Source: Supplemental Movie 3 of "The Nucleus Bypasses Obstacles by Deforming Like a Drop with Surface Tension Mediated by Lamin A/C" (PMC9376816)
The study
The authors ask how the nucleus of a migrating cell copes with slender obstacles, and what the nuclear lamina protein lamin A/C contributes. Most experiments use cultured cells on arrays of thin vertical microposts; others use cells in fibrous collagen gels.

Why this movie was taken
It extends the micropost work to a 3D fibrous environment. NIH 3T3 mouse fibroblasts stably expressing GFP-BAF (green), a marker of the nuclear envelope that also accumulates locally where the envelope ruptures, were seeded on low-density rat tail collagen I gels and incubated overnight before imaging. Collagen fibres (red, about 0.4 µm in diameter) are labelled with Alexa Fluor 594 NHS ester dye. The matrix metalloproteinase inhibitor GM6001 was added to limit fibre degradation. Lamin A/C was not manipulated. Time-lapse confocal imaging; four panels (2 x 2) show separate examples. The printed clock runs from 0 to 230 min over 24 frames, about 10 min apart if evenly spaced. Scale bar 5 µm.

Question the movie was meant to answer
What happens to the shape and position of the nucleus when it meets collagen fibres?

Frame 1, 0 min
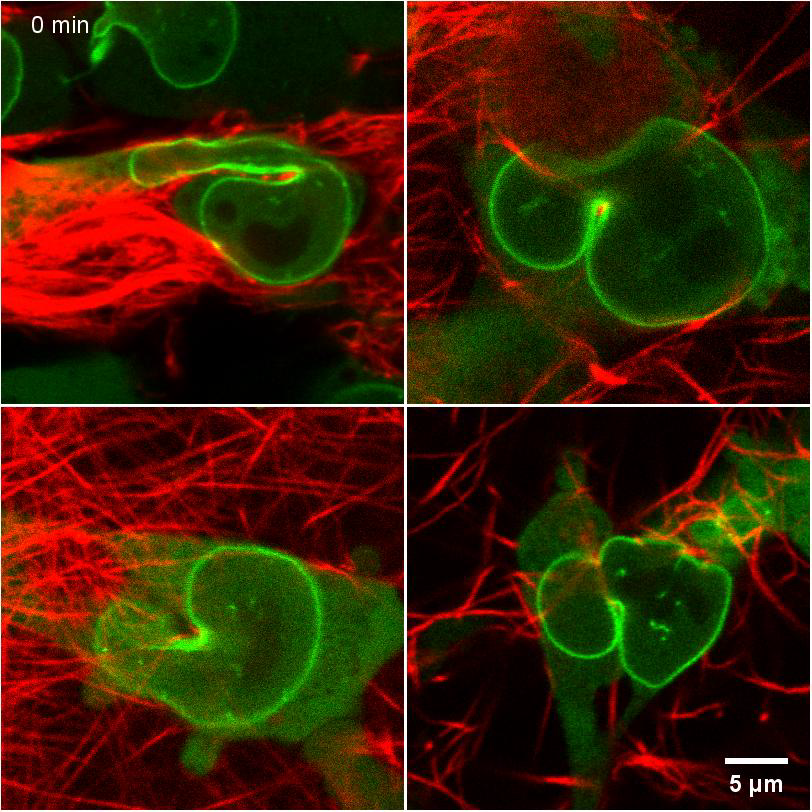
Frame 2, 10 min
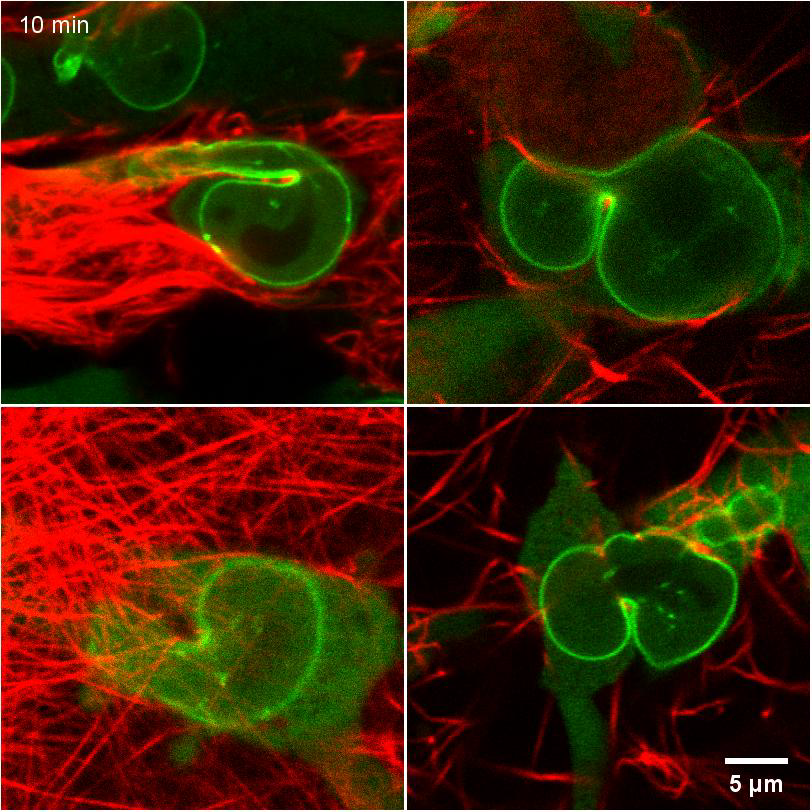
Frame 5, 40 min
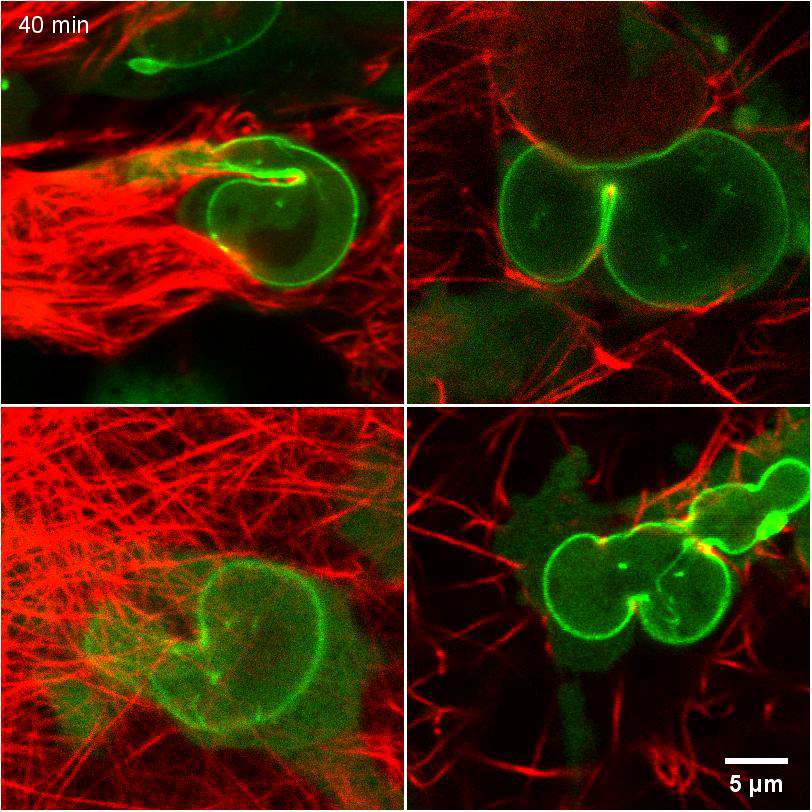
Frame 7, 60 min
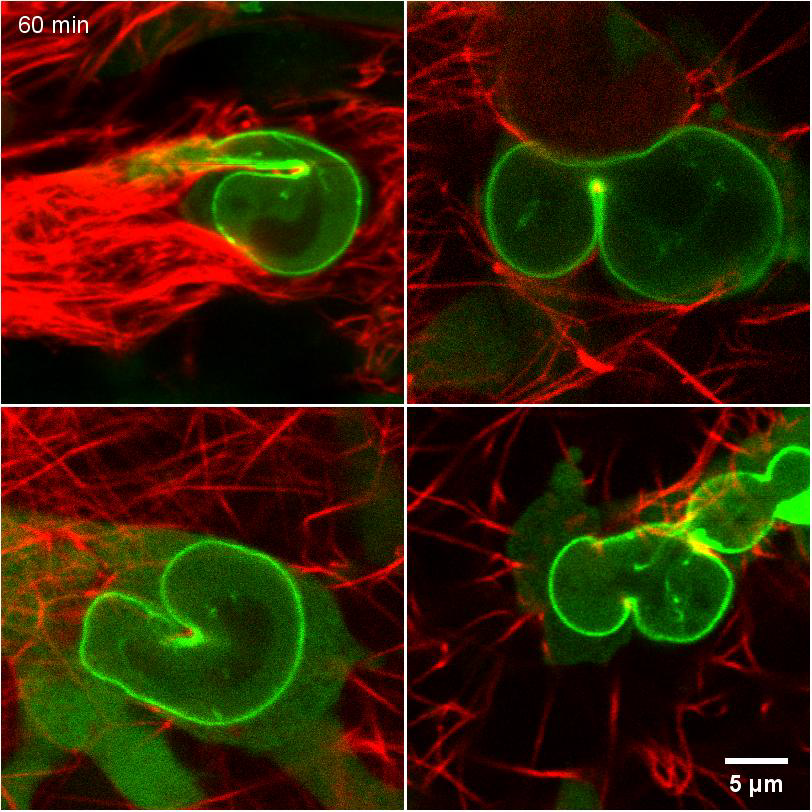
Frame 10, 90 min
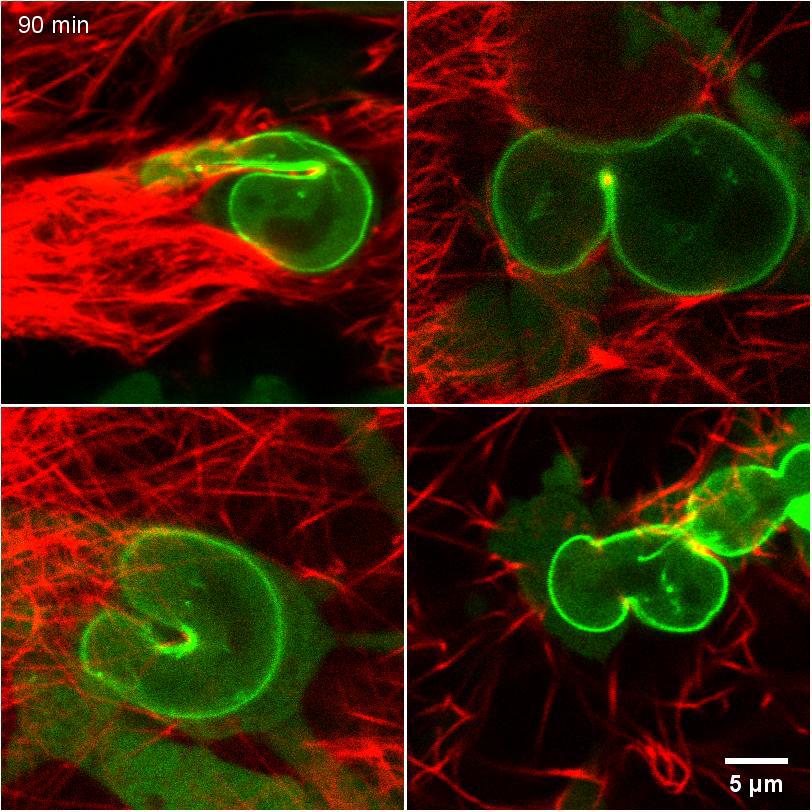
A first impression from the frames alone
GFP-BAF at the cleft tip is brighter than the paired envelope just behind it, for the whole movie. Seen: the upper-right cleft tip carries a focal BAF-bright spot, fading along the cleft in a comet-like gradient, although the cleft walls behind it are also closely apposed envelope. It persists for 230 min without a burst. Inference: simple doubling of envelope may not account for the excess. Extra membrane folding, envelope curving through the depth of the section along the fibre, curvature- or tension-linked BAF recruitment, or a long-lived local lamina gap could all contribute. If real, the tip would be a standing BAF-rich site rather than a rupture transient.

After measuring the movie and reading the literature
Bright nuclear-envelope spot where a fibre indents nucleus
In one nucleus folded around a collagen fibre, the tip of the fold stayed brighter in a nuclear-envelope marker than the two walls behind it in all 24 frames, more than in-plane folding alone predicts, but a single image plane cannot tell extra protein from tilted or bunched-up envelope.

The tests that would settle cause (z-stack of this nucleus, BAF normalised to a membrane marker, lamin stain, leakage reporter, FRAP) cannot be run on these files, so what follows separates an observation from an open mechanism.

A nucleus sliding past a thin collagen fibre folds around it: two walls and a tip wrapping the fibre. In the upper-right nucleus the tip is brighter in GFP-BAF than the paired walls in 24 of 24 frames, by 1.66-2.34 fold in the 21 frames where the walls stay measurable. The decline is comet-like. Clipping and collagen bleed-through do not create it. The lower-left tip also exceeds the cleft just behind it in 6 of 6 frames, but is clipped and its walls splay, and in late frames the cleft brightens again farther back. The upper-left tip does not stand out in 0 of 8 frames tested as a success. So two of three named tips hold.

A loop of uniform envelope, blurred in one plane, should exceed its walls by only about 1.1-1.4 fold at the loop sizes fitted. The first reader was therefore right that simple doubling is not enough, in this nucleus. What supplies the rest is untested. The fibre enters obliquely in some frames, with a diffuse sheet beside the tip, and tilted envelope collects more light; I favour this at about 50%. Yet Fig. 5C shows a bright tip along a nearly vertical fibre, which tilt does not explain.

Posts give a divided answer, one nucleus each. Movie 1 exceeds prediction in 5 of 7 frames; Movie 2, with wider open rings, gives 0.81-1.58, no clear excess. Other measures of Movie 2 disagree: tip/wall above 1 in 6 of 12 fits and a sector median of 1.90, affected by misplaced centres. A fit with a lumen term is indecisive for the upper-right tip (0.71-3.63).

Against BAF recruitment by curvature, the paper's Fig. S1D puts large BAF peaks mostly away from post invaginations, and Fig. 2D shows two other envelope constructs bright at a post tip, pointing to envelope amount rather than BAF itself. A lasting rupture is unlikely: no nucleoplasmic step, and fibre invaginations elsewhere kept lamin A/C continuous (PMC9443471).

The source paper displays the bright tip in Fig. 5 but the passages read do not discuss or measure it. What is new is one measured nucleus; real enrichment stands at about 25-28%.

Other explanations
1) True enrichment of BAF, or of envelope proteins generally, by curvature or tension: about 28%. For: excess over in-plane prediction in UR (24 of 24) and Movie 1 (5 of 7). Against: absent in Movie 2 in most frames; a fit with a lumen term gives UR ratios 0.71-3.63, below 1 in 2 of 13 frames; in Fig. S1D invagination curvature dips carry at most small BAF bumps (by eye). 2) Extra folds or bunched envelope at the fibre: about 19%. For: inner-membrane GFP-N144 and outer-membrane KASH constructs both look bright at a post tip, with a side process (by eye). Against: one clean loop in many UR frames. Not separable from tilt. 3) Long-lived lamina gap or rupture: about 3%. Against: no flare or nucleoplasmic step; rupture rare on posts and usually not along the invagination; on suspended fibres lamin A/C was not discontinuous and no appreciable leak was seen (PMC9443471). Not tested here. 4) Bleed-through or clipping as cause: rejected for UR.

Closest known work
PMC9376816 (source, opened): displays the same tips and plots BAF against curvature for ruptured micropost nuclei; no tip/wall measurement at collagen. PMC9443471 (passages opened): nearest independent paper; sharp, rupture-free invaginations at suspended fibres, diameter-dependent, lamin A/C not discontinuous there; no BAF tip/wall comparison in the passages read. What is left: a measured GFP-BAF tip excess lasting 230 min at a collagen fibre, in one nucleus, cause unknown. PMC12302533 (passages opened): nanopillar envelope curvature 2.5-4.5 per µm and stretch; no BAF comparison in those passages. PMC8928808 (opened by word search, no matches; abstract): curvature dilutes lamin-B; different protein, opposite sign. PMC9617480 and PMC8909658 (abstracts only): BAF and A-type lamins gather at ruptures; no rupture sign here.

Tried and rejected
First tracker lost the tip in frames 11 and 19; widened. Sector density gave UR tip/rim 2.1-3.6 in the printed frames, but also Movie 2 tip/rim median 1.48 and tip/wall 1.90, which goes against calling Movie 2 flat; several centres slipped onto the wall there and small radii inflate UR, though the four early Movie 2 frames gave tip/rim 0.96-1.12. Lumen-term hairpin fit: Movie 2 median 0.98 but above 1 in 6 of 12 frames; Movie 1 1.11-1.73 in 7 of 7; UR degenerate. My earlier view that in-plane geometry and blur explain most of the spot was dropped after a check. Movie 2 ring sizes in some fits sat near the limit.

